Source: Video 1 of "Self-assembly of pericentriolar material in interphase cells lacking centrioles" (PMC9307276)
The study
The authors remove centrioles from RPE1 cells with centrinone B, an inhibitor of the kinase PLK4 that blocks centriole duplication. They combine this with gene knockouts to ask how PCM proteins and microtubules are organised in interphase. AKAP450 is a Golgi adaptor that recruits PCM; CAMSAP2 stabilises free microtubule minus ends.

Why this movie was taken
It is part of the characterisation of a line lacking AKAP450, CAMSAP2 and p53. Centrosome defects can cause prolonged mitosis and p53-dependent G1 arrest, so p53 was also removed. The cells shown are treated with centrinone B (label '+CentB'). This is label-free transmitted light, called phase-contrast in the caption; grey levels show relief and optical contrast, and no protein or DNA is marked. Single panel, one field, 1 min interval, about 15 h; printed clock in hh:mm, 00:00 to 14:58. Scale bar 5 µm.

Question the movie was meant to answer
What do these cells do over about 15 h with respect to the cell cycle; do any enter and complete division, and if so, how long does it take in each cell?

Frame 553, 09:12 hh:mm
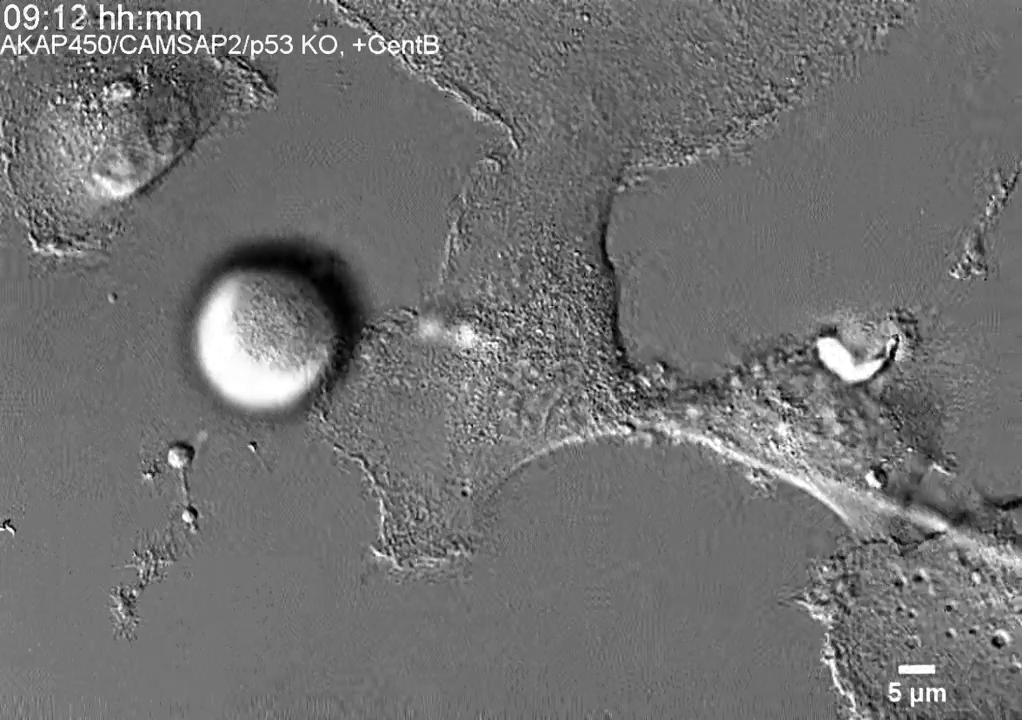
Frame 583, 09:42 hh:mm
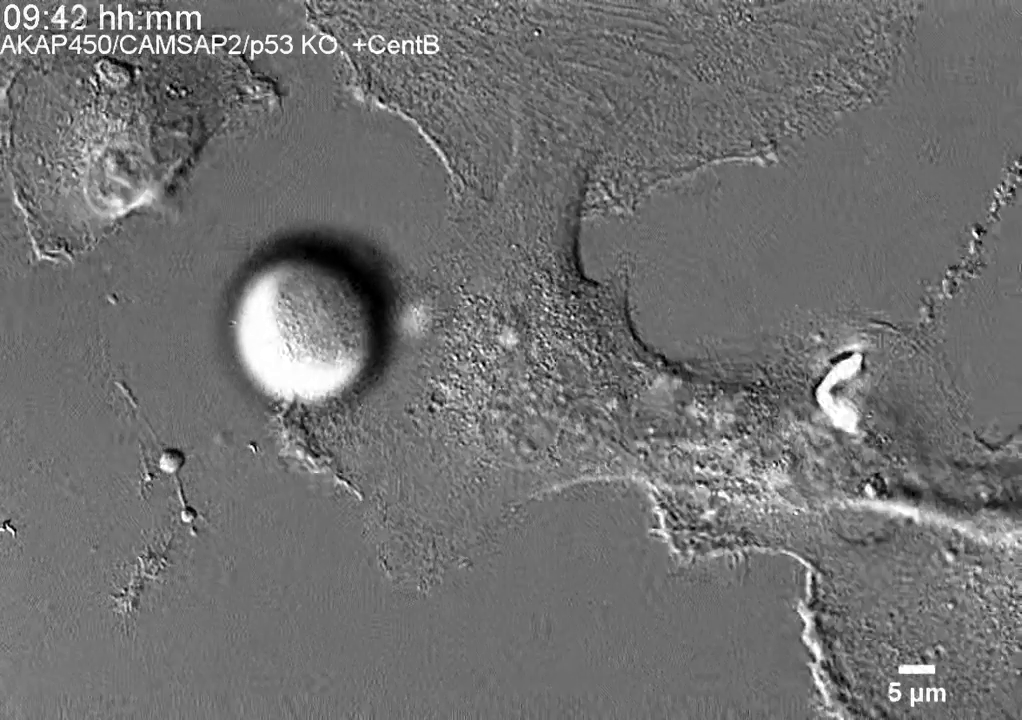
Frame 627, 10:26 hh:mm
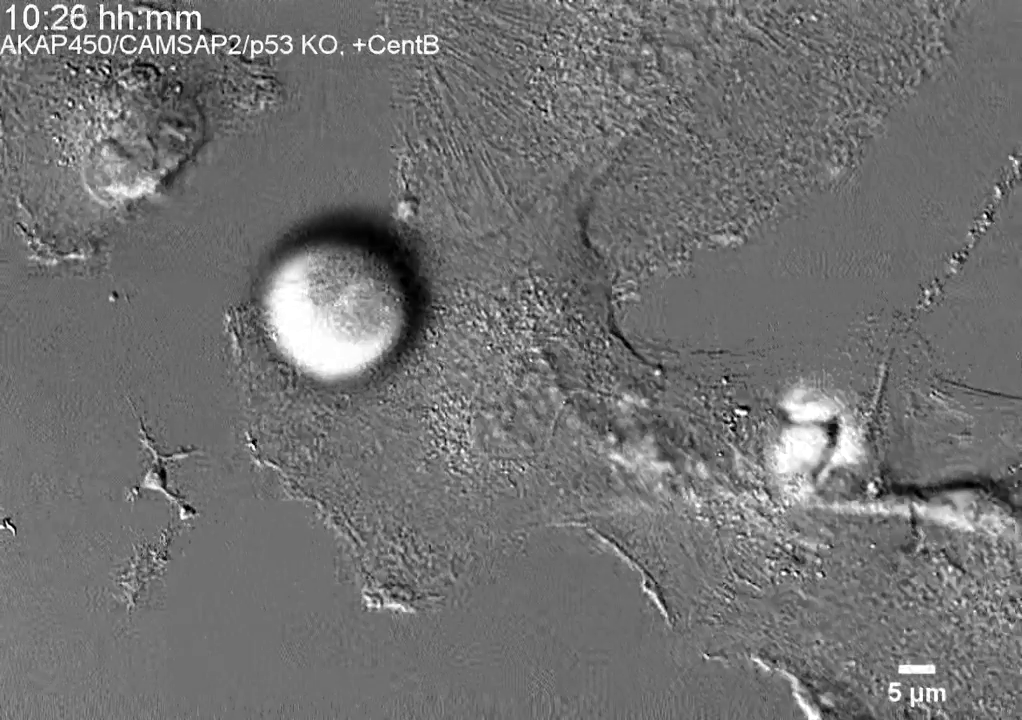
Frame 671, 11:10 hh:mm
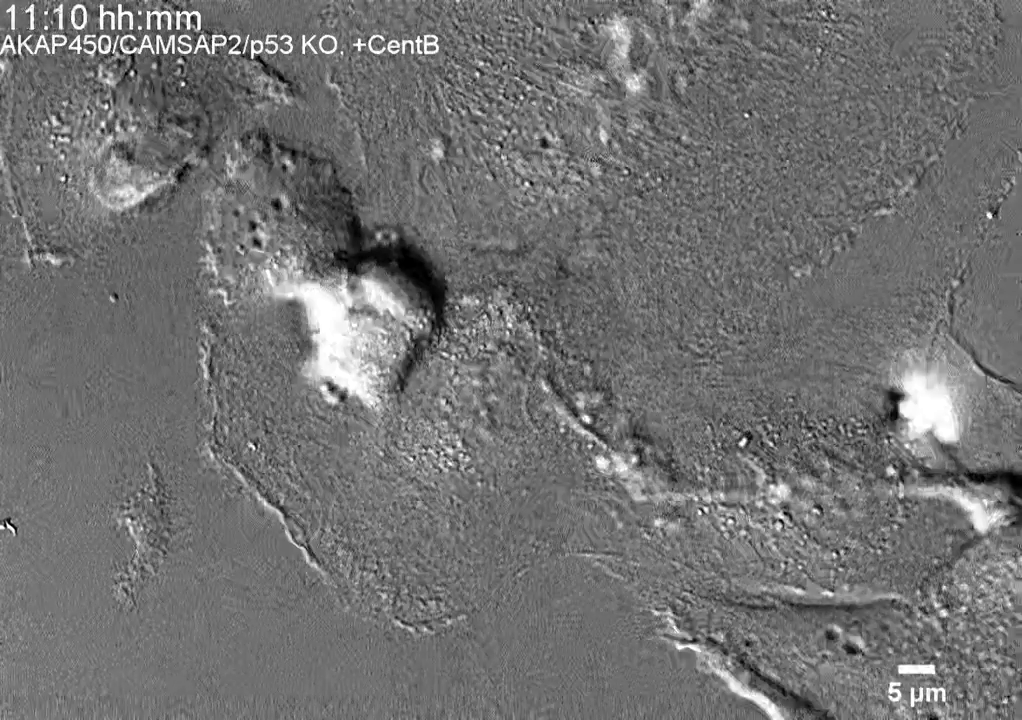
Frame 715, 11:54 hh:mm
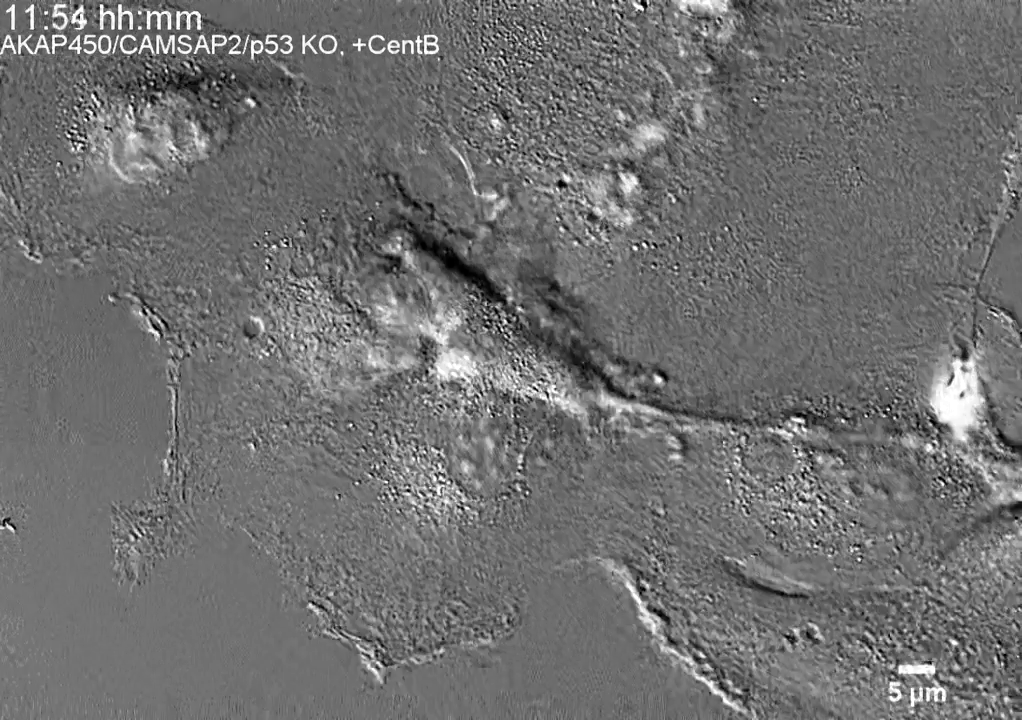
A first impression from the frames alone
Abrupt exit with several simultaneous clefts and a long bent process, then regrouping. Seen: after about four hours as a smooth sphere, the cell is cut within a few minutes into three or four lobes. At 10:40 one is a narrow zig-zag process extending over the neighbour, and by 10:48 the lobes have regrouped into one lumpy mass. Known: multipolar spindles can give several furrows that regress. Inference: the worm-like process does not look like an ordinary furrow product or a round polar bleb. It might be an anucleate lobe squeezed out by unfocused cortical contractility, a stretched intercellular bridge, or a protrusion seeking adhesion on top of another cell.

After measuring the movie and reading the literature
Cell breaks into lobes, then pulls together
After nearly four hours as a smooth ball, one dividing cell without centrioles split into four lobes within a few minutes, pushed out long arms that changed every couple of minutes, and drew back into one lumpy mass before flattening.

Limits first. The cross and the bent process are seen in one of two mitotic exits in this field. Nothing marks DNA, spindle or myosin, no other movie shows division, and there is no untreated control, so the cause is untested.

The shape change is real. The cell rounded at about 06:36-06:40 and stayed a smooth sphere until 10:30. At 10:32 it was dented; at 10:34-10:36 it was a four-lobed cross; at 10:38-10:42 a tapering process reached over the neighbour and bent. Longest diameter of the bright mask rose from about 19 to 34.7 um and solidity fell from about 0.87 to 0.53, though not in every frame: 633 and 639 stayed within the sphere's range. The process traced roughly 20-30 um by hand and narrowed to about 2.5 um. It was gone as a raised structure by 10:44-10:46.

The 'worm' is one of several lobes that appear, stretch and shrink between 2 min samples. Another, at upper left, turned into a ruffled lamella by 10:52. Regrouping is gradual: at 10:48 deep clefts remain, and flattening takes another hour. The neighbour, round for about one hour, also left mitosis with irregular lobes, but no cross: it showed two main bodies and then ragged projections. Two other round bodies did not exit in view.

For this cell I favour a several-furrow exit with partial regression (about 60%). The regular cross and four later nucleus-like outlines fit, but those nuclei are not traced to it. Against it stand the neighbour's two-bodied form and the source's bipolar metaphase and two-way telophase. Exaggerated contractility without pole-linked furrows is the main rival (about 30%); HeLa poles without a centrosome, however, had fewer blebs (PMC8065111). A single furrow with ordinary blebs does not fit this cell.

The source prints this cell in Figure 2-figure supplement 3B: cross at 10:35, lumpy mass at 10:50 and 11:00, and the neighbour's irregular exit. The legend treats them only as different mitosis durations; the bent process falls between panels, and the passages retrieved do not discuss lobes. The nearest paper, PMC4891019, reports multipolar RPE1 divisions into two to four cells that often fuse. What is left is one bent process in one cell: low novelty. Labelled DNA, tubulin and myosin through exit would settle it.

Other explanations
(1) Exaggerated cortical contractility or blebbing during a bipolar division or slippage, with no pole-linked furrows: about 30%. For: lobes change in each 2 min interval; the neighbour looks two-bodied with ragged projections. Against: the first pattern in this cell is a regular cross; in HeLa, poles lacking a centrosome had fewer blebs (PMC8065111). (2) Normal bipolar anaphase, one furrow plus ordinary polar blebs: about 5% for this cell; against: several clefts at once and a process of about 20-30 um. (3) Death or apoptotic blebbing: about 3%; against: the mass flattens and spreads. (4) Image artefact: under 2%; no splice and the source figure shows the same cell as a cross at 10:35. Separate question, nature of the process: stretched intercellular bridge about 7%; it has a free tapered tip with no body seen at its end in 639-643, but the tip lies over a granular neighbour and a thin continuation could be missed. Pressure-driven lobe versus adhesive protrusion cannot be separated.

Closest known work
Nearest: PMC4891019 (opened in part): time-lapse of chrysotile-treated RPE1/LC-HK2 cells; multipolar mitoses divide into 2-4 cells, often followed by fusion into bi- or multinucleated cells. Same: several-way division then regrouping. Different: cause (cytokinesis regression and extra centrosomes) and no long bent process in the passages I read. Left as new: only the bent process in 1 cell. PMC9307276 (source; passages and figure opened): same cell, cross and lumpy mass printed without comment. PMC11296703 (opened in part): acentrosomal p53-null RPE1 and U2OS live phase imaging; delay lies before anaphase, anaphase-to-cytokinesis time not significantly changed; division fails when the checkpoint kinase MPS1 is inhibited. Lobing not described in the passages read. PMC8065111 (opened in part): centrinone B HeLa poles without a centrosome have fewer blebs; unequal pressure destabilises the furrow. PMC6721694 (opened in part): heat-stressed cancer cells, multipolar division linked to polyploidy.

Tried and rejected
Duplicate/splice check: none. Outline segmentation by absolute smoothed deviation failed on the plain sphere (solidity 0.46-0.97; circularity 0.4-0.5) and was discarded, so the neighbour has no shape numbers, only inspection. Bright-mask measure kept, although it does not flag frames 633 and 639. Counting nuclei before entry: too faint. Tracing nuclei at 13:48 back to this cell: not secure. Looking for more exits in this field: none beyond the two. Video 4: interphase. Ten literature searches found no report of the bent process itself.

